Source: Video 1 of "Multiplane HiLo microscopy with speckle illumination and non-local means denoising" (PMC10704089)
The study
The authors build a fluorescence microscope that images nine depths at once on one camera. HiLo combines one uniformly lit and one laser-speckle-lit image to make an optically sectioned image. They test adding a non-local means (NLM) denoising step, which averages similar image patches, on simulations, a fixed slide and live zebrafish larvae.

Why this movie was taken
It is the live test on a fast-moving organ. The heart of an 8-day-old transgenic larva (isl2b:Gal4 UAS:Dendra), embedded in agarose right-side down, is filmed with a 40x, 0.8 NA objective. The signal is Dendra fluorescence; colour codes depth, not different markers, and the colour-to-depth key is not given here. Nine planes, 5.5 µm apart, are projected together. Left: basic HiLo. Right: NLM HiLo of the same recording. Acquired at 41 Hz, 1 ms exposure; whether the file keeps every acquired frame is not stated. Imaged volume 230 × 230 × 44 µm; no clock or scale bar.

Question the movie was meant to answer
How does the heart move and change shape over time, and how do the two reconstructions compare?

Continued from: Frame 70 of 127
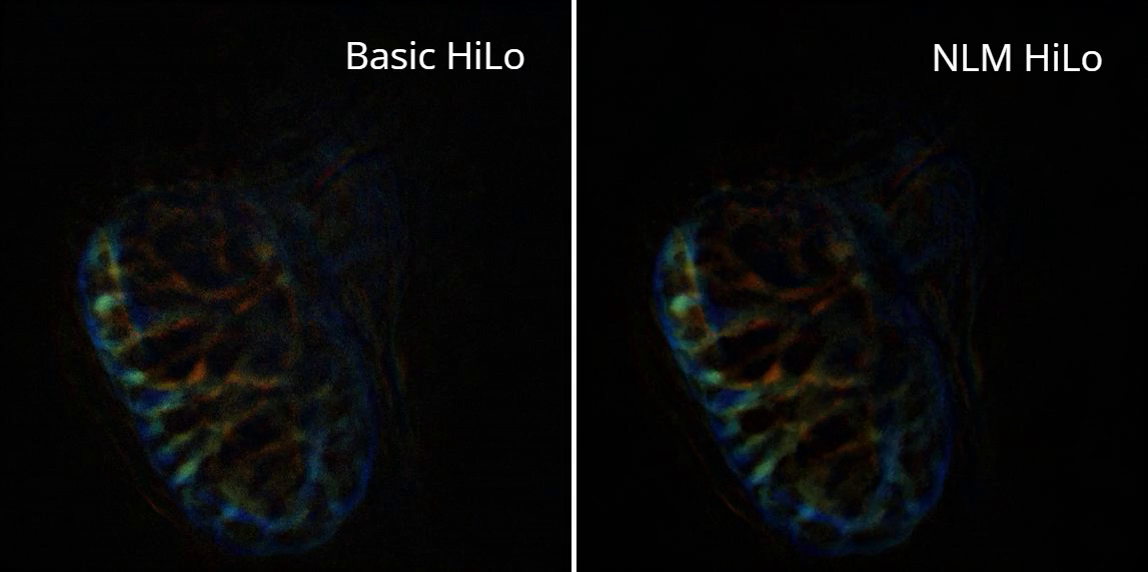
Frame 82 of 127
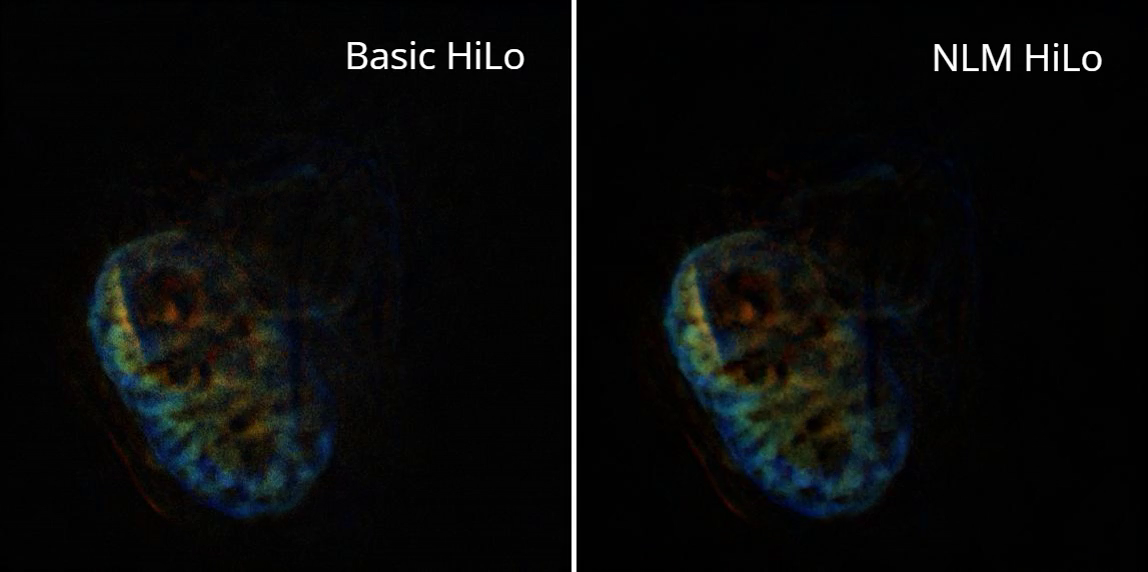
The ventricle makes its fourth systole while the atrium refills. Fullness holds to about frame 72, then shortening starts near frame 73 to 74, again about 23 frames after the previous onset. The apex and the lower atrial-side wall move inward while the upper end stays nearly fixed, until the chamber reaches its shortest length at about frame 80. The apex then turns outward and the upper end sinks with no further shortening, so the compact chamber slides along its axis rather than contracting from one end to the other.

The trabecular compartments inside the upper wall opposite the atrium close until wall and inner layer form an almost solid band, probably as shortening cardiomyocytes squeeze blood from the meshwork into the main lumen. A dark pocket persists near the base, perhaps residual blood or the route to the outflow.

The atrium's lower border follows the descending junction with the ventricle while its roof reappears high above, so ventricular shortening probably stretches the atrium and helps draw in venous blood. The apex and atrial remnant brighten together briefly near frame 74; motion between HiLo's paired exposures probably contributes.

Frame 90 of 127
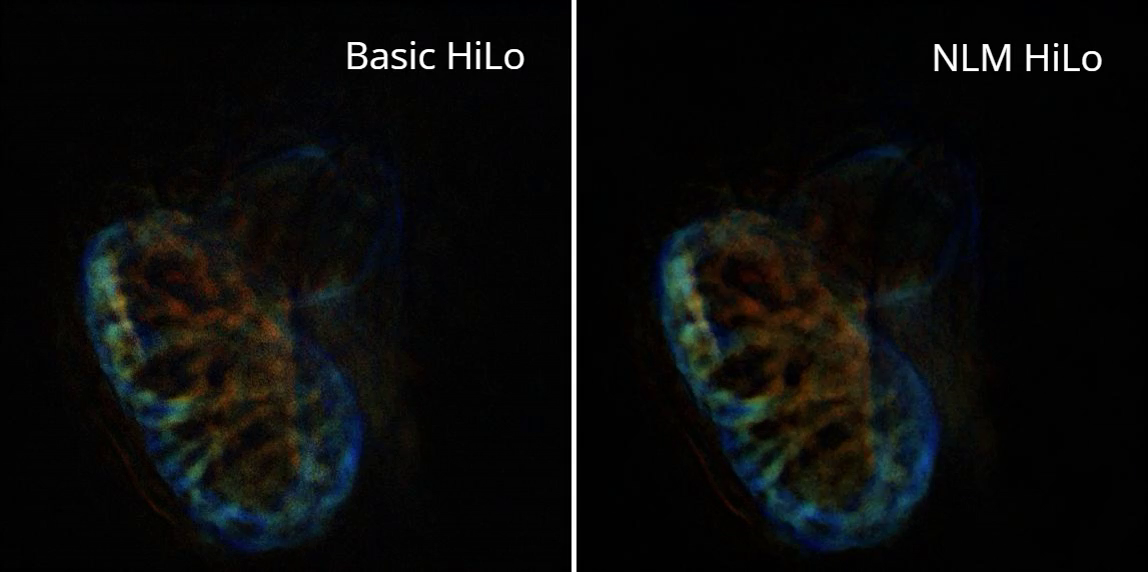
The ventricle passes end-systole and enters its fourth diastole, at the same stage it reached 23 frames earlier, so the rhythm is holding. Until about frame 85 the apex moves outward while the upper end still sinks slightly, repeating the slide along the chamber's axis. The upper end then reverses, and lengthening and widening are fastest from frame 87 to 90.

The upper wall opposite the atrium loosens: its nearly solid band and straight inner layer separate into beads with dark gaps, while trabeculae below spread into cords. Relaxing cardiomyocytes are probably letting blood re-enter the meshwork squeezed shut in systole, though the movie shows reopening spaces, not flow. Trabecular depth shifts again near the base. The straight edge on the atrial side stays put as tissue moves, so it may be an imaging-plane boundary rather than an anatomical layer.

The atrium stays large and becomes more sharply outlined in the last frames. It has not emptied, so relaxation and recoil probably drive early filling, perhaps joined by beginning atrial contraction.

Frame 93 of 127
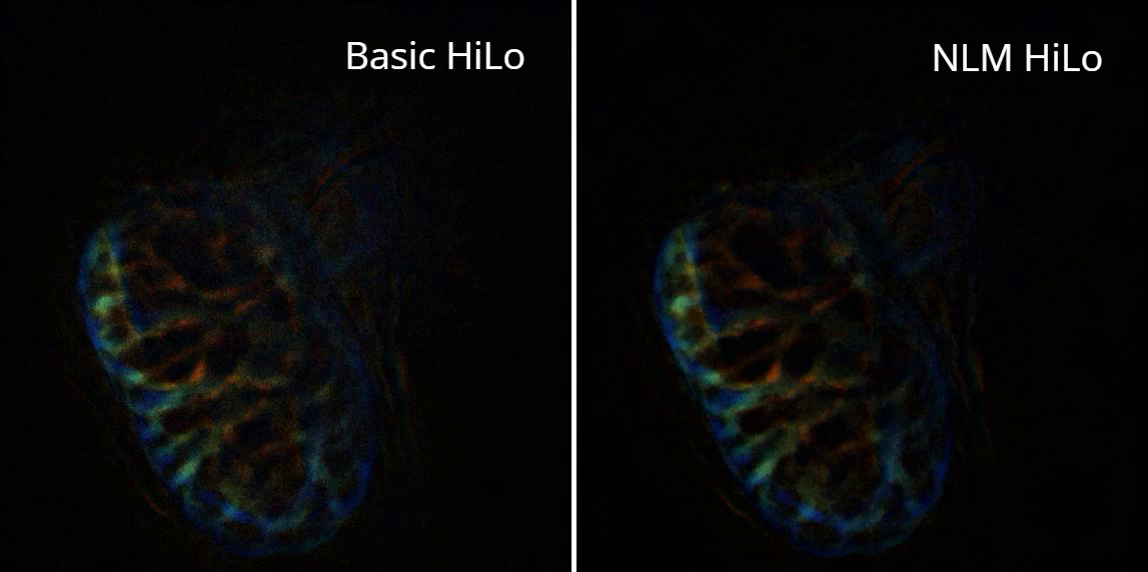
The atrium makes its fourth visible contraction and tops up the ventricle, again about 23 frames after the last collapse, so the pacemaker rhythm stays steady. The rounded atrium shrinks most in the first frame, then folds into a small remnant crossed by a thin crease. This suggests that the sharp outline at frame 90 marked full atrial stretch just before contraction.

The atrial floor rises as the ventricle's upper end swells and the notch between the chambers fills out, while the apex barely moves. The atrioventricular junction therefore probably shifts toward the atrium, reversing its descent in systole, as blood crosses the open valve.

Trabeculae are pulled into slender cords and compartments open behind the atrial-side wall. The upper wall opposite the atrium opens less: its inner layer stays close, with only small dark gaps, so the meshwork probably does not stretch evenly. The straight atrial-side edge fades but hardly moves as the wall beyond it shifts outward, favouring an imaging boundary.

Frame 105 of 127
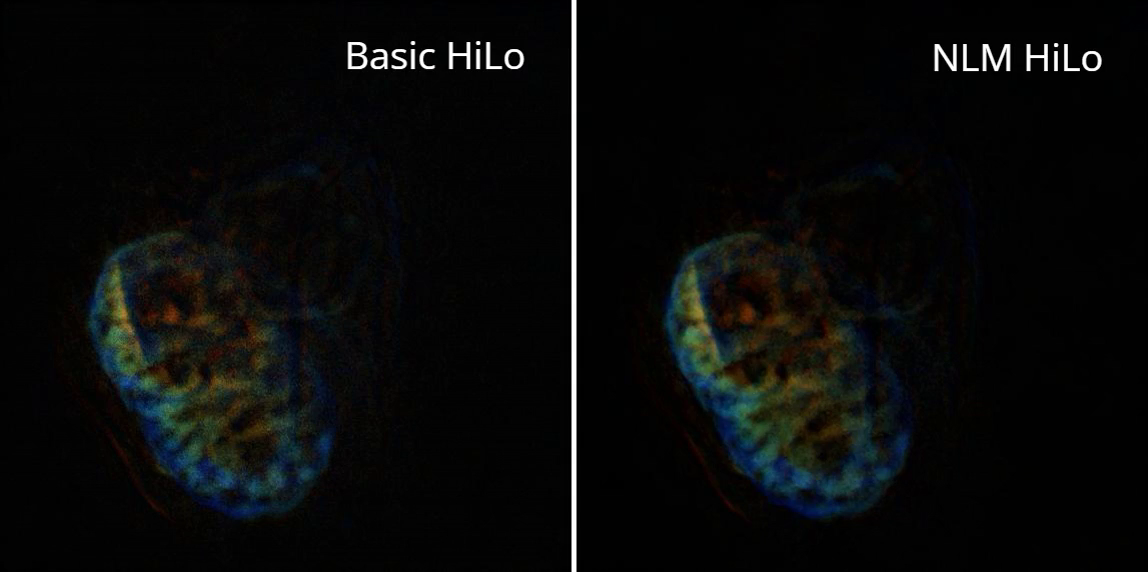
The ventricle carries out its fifth systole, again about 23 frames after the last and about five frames after atrial collapse, so rhythm and atrioventricular delay are holding. It stays full through frame 95; by 97 the apex has brightened and begun to lift while upper trabeculae remain stretched. The apex keeps lifting to about frame 103, when the chamber is shortest. Over the last two frames the apex moves back outward as the upper end sinks, so the compact ventricle again slides along its axis after it has finished shortening.

Trabecular compartments shrink unevenly as cardiomyocytes probably shorten and squeeze blood into the main lumen. Apical spaces become small pores in a thicker, beaded wall, while the upper wall opposite the atrium compacts into a nearly continuous band. Its straight inner edge tilts and descends with the wall, favouring tissue over a fixed imaging boundary. The dark basal pocket persists, so the lumen has not fully closed there.

The atrial remnant brightens briefly at frame 97, then its floor descends with the atrioventricular junction and its roof reappears above, as expected of an atrium refilling during ventricular ejection.

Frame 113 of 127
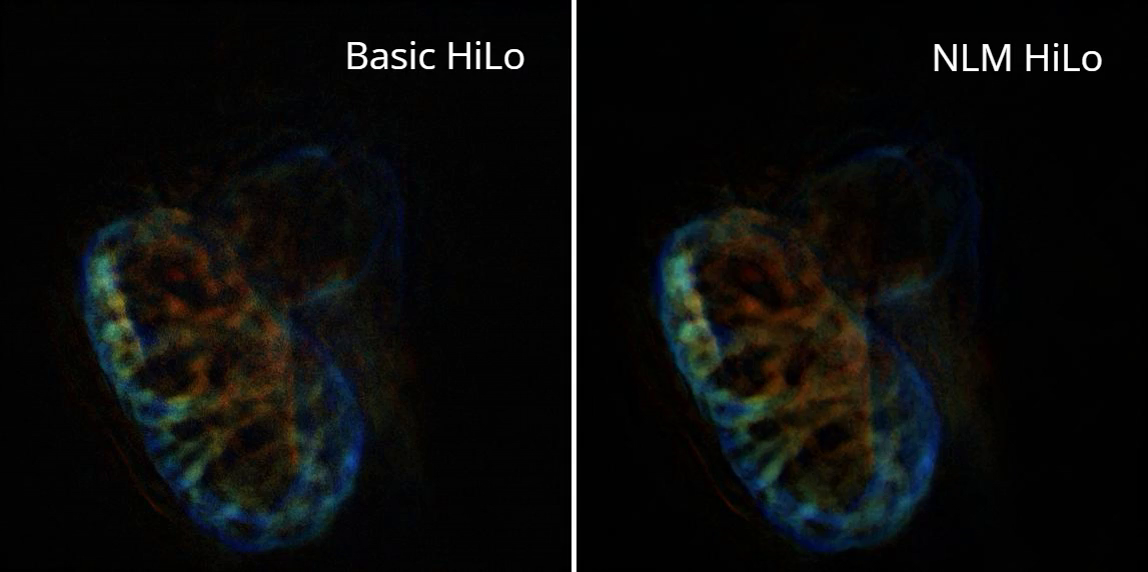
The ventricle ends its fifth systole and begins refilling, at the stage it reached 23 frames earlier, so the beat remains regular. The apex moves outward from the start, while the upper end still sinks slightly until about frame 108 or 109. The chamber therefore again slides partly along its axis before lengthening at both ends. The upper end then rises, and the atrial-side wall bulges most between frames 112 and 113.

As cardiomyocytes probably relax, trabeculae separate into cords around widening spaces, presumably filling with blood. The compact upper wall loosens late: its straight inner edge travels with it, then breaks into beads, supporting tissue that tightens and releases.

The atrium becomes larger and more sharply bordered, its roof and floor shifting away from the ventricle by the last frame. It has not emptied, so it is probably near or just entering systole. Dendra brightens during this fastest expansion, contrary to simple thinning; depth shifts or motion between HiLo's paired exposures may explain it.

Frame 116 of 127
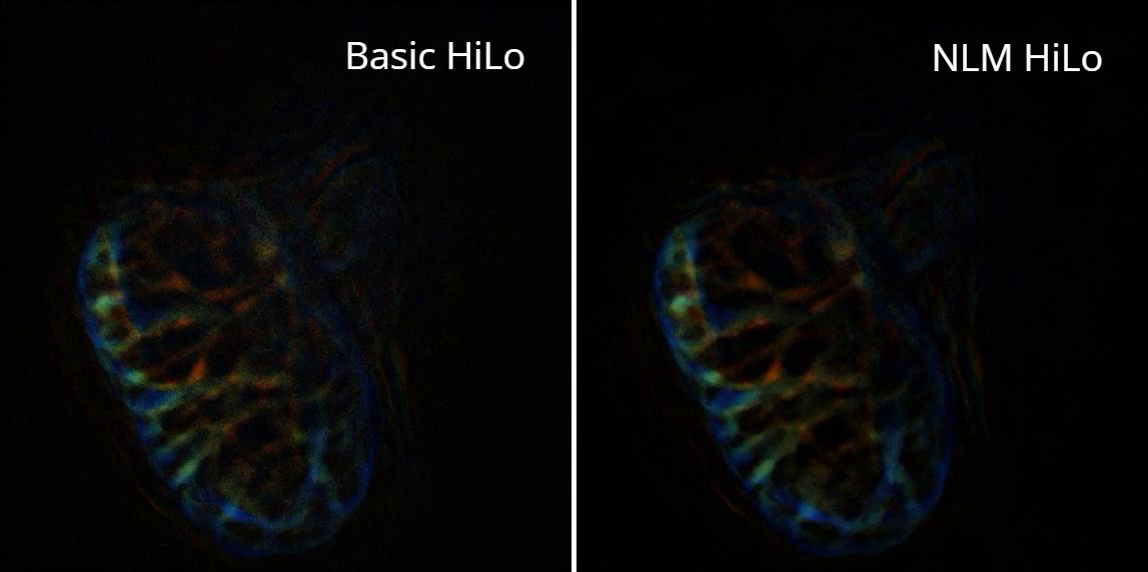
The atrium contracts for the fifth time, again about 23 frames after its last collapse, so pacemaker rhythm is steady to within about a frame across the movie. It has already shrunk by frame 114, then folds around a thin crease into a faint remnant by 116, so the sharply outlined atrium at 113 was at or near the onset of systole.

The ventricle takes up this late fill mainly at its upper end and atrial side, mostly by frame 115, while the apex barely moves. The notch between the chambers fills out as blood presumably crosses the open valve. Relaxed trabeculae are drawn into slender cords spanning wider spaces, probably loading their cardiomyocytes before the next beat. Small compartments reopen in the upper wall opposite the atrium, but its inner layer stays close.

Dendra dims again between 115 and 116 although the outline is nearly still. The loss is mostly of diffuse signal while the fine cords stay clear, as expected if less motion between HiLo's paired exposures leaves less false haze, though depth shifts may contribute.

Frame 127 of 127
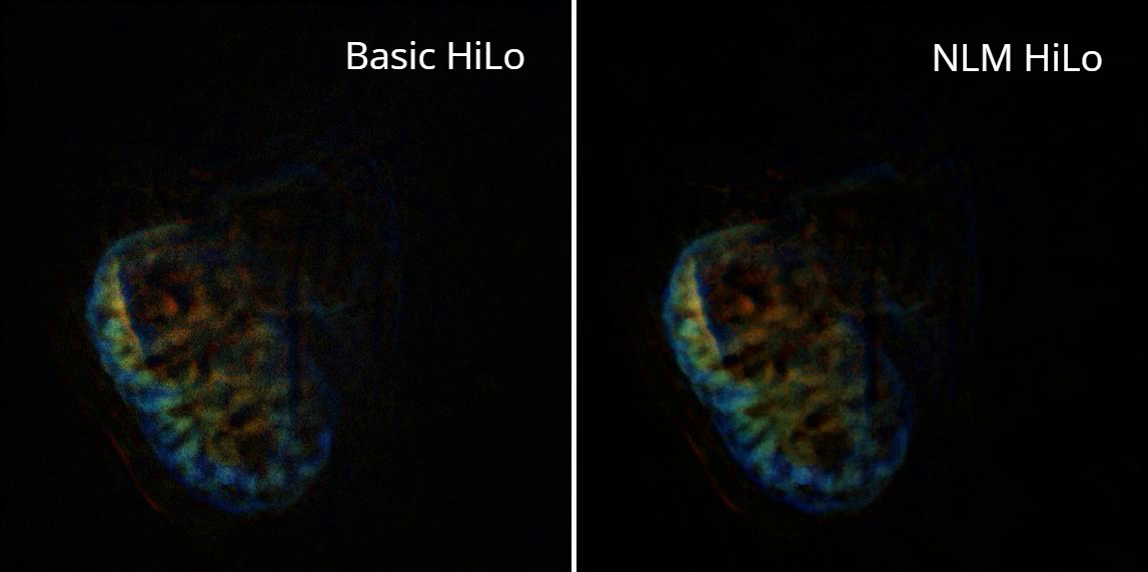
The ventricle begins its sixth systole on schedule, about 23 frames after the last, and the movie ends before it visibly starts to refill. It holds its full size to about frame 118. The apex brightens at 119 and has lifted by 120, again about five to six frames after atrial collapse, so the atrioventricular delay has held through every beat. The apex keeps lifting to about 125 or 126, when the chamber reaches its shortest length. In the last frame it starts back outward while the upper end continues to sink, the beginning of the same whole-chamber slide seen in earlier beats.

As cardiomyocytes probably shorten, the slender cords break into short, crowded segments and the apical spaces shrink to pores. The upper wall opposite the atrium compacts last, around its tilting inner edge, yet a dark pocket persists near the base. The atrial floor follows the sinking atrioventricular junction and a faint roof reappears, as expected of refilling.

The bright apical signal at 119 to 121 fades although the tissue goes on compacting, favouring HiLo motion haze over tissue density. The straight atrial-side edge stays fixed while the wall moves inward, supporting an imaging boundary.

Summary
The larval heart works as two pumps in series: the atrium fills the ventricle, which then contracts while the atrium refills. Times assume 41 Hz with every frame kept, giving about 3.1 s. Five atrial contractions are visible (around frames 22–24, 45–46, 68–70, 91–93 and 114–116; about 0.5, 1.1, 1.7, 2.2 and 2.8 s). The beat repeats every 23 frames, 0.56 s, near 1.8 beats per second, slightly below the 2 Hz reported for embryos at 24 °C (PMC5747520). Ventricular shortening begins five to six frames (0.12–0.15 s) after each atrial collapse starts, consistent with atrioventricular delay, and lasts about 0.2 s. It removes about 17% of projected length and roughly 40% of projected area. The compact ventricle then slides toward its apex for about 0.1 s before refilling. About half the lost length, but only about a quarter of the area, returns before the atrium clearly begins to shrink; the rest comes in the few frames of atrial emptying.

In each cycle the trabeculae crowd together as lumen spaces close, then stretch into cords as they reopen, presumably with blood. The movie opens near end-diastole and ends in the sixth ventricular systole, with no obvious change in rhythm.

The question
The movie clearly answers how the projected outline moves. The ventricle shortens from a full, open mesh (frames 1, 93) to a compact chamber (36, 127), while the atrium goes from a folded remnant (93) to a rounded chamber (67). The apex lifts first (73–80), then both ends travel together toward the apex (80–84).

It only partly answers three-dimensional shape: depths are projected, the depth key is missing, and neither volume nor flow can be measured. NLM shows the same walls, cords and timing with less grain, about a third of the basic level in the empty background, and most usefully around the lumen and faint atrium (67, 93). Without ground truth, finer accuracy remains unproven. Brightness rises and falls with wall speed in both reconstructions, mostly as diffuse signal, so it is probably HiLo motion haze rather than Dendra content.

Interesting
First, the apex seems to lead, but basal, middle and apical trabeculae shorten within about a frame of each other (73–80), and the later upper-end descent is a slide at constant length (57–61, 80–84). I am confident of the slide and fairly confident of the near-synchrony, but not of what moves the chamber: atrial filling and elastic attachments are both possible. Adult zebrafish mapping has given both base-first and apex-first activation (PMC3439475). Faster voltage or calcium imaging, compared with wall strain, would settle the order here.

Second, the upper wall opposite the atrium compacts late, while a basal pocket stays dark (36, 82, 127). Trabecular regions may empty unevenly, with the pocket leading to the outflow. I am moderately sure of the pattern and unsure of its role. Labelled red cells would test it, as would trabeculation-deficient *erbb2* mutants, best at about 5 days because they contract poorly by then and start to die at 7 (PMC5988815).

Third, the atrial floor descends with the atrioventricular junction as the atrium refills (78–82, 101–105). Ventricular contraction may help draw in venous blood. I am fairly sure of the coupling, but suction is speculative. Measuring venous flow while ventricular contraction alone is blocked would test it.

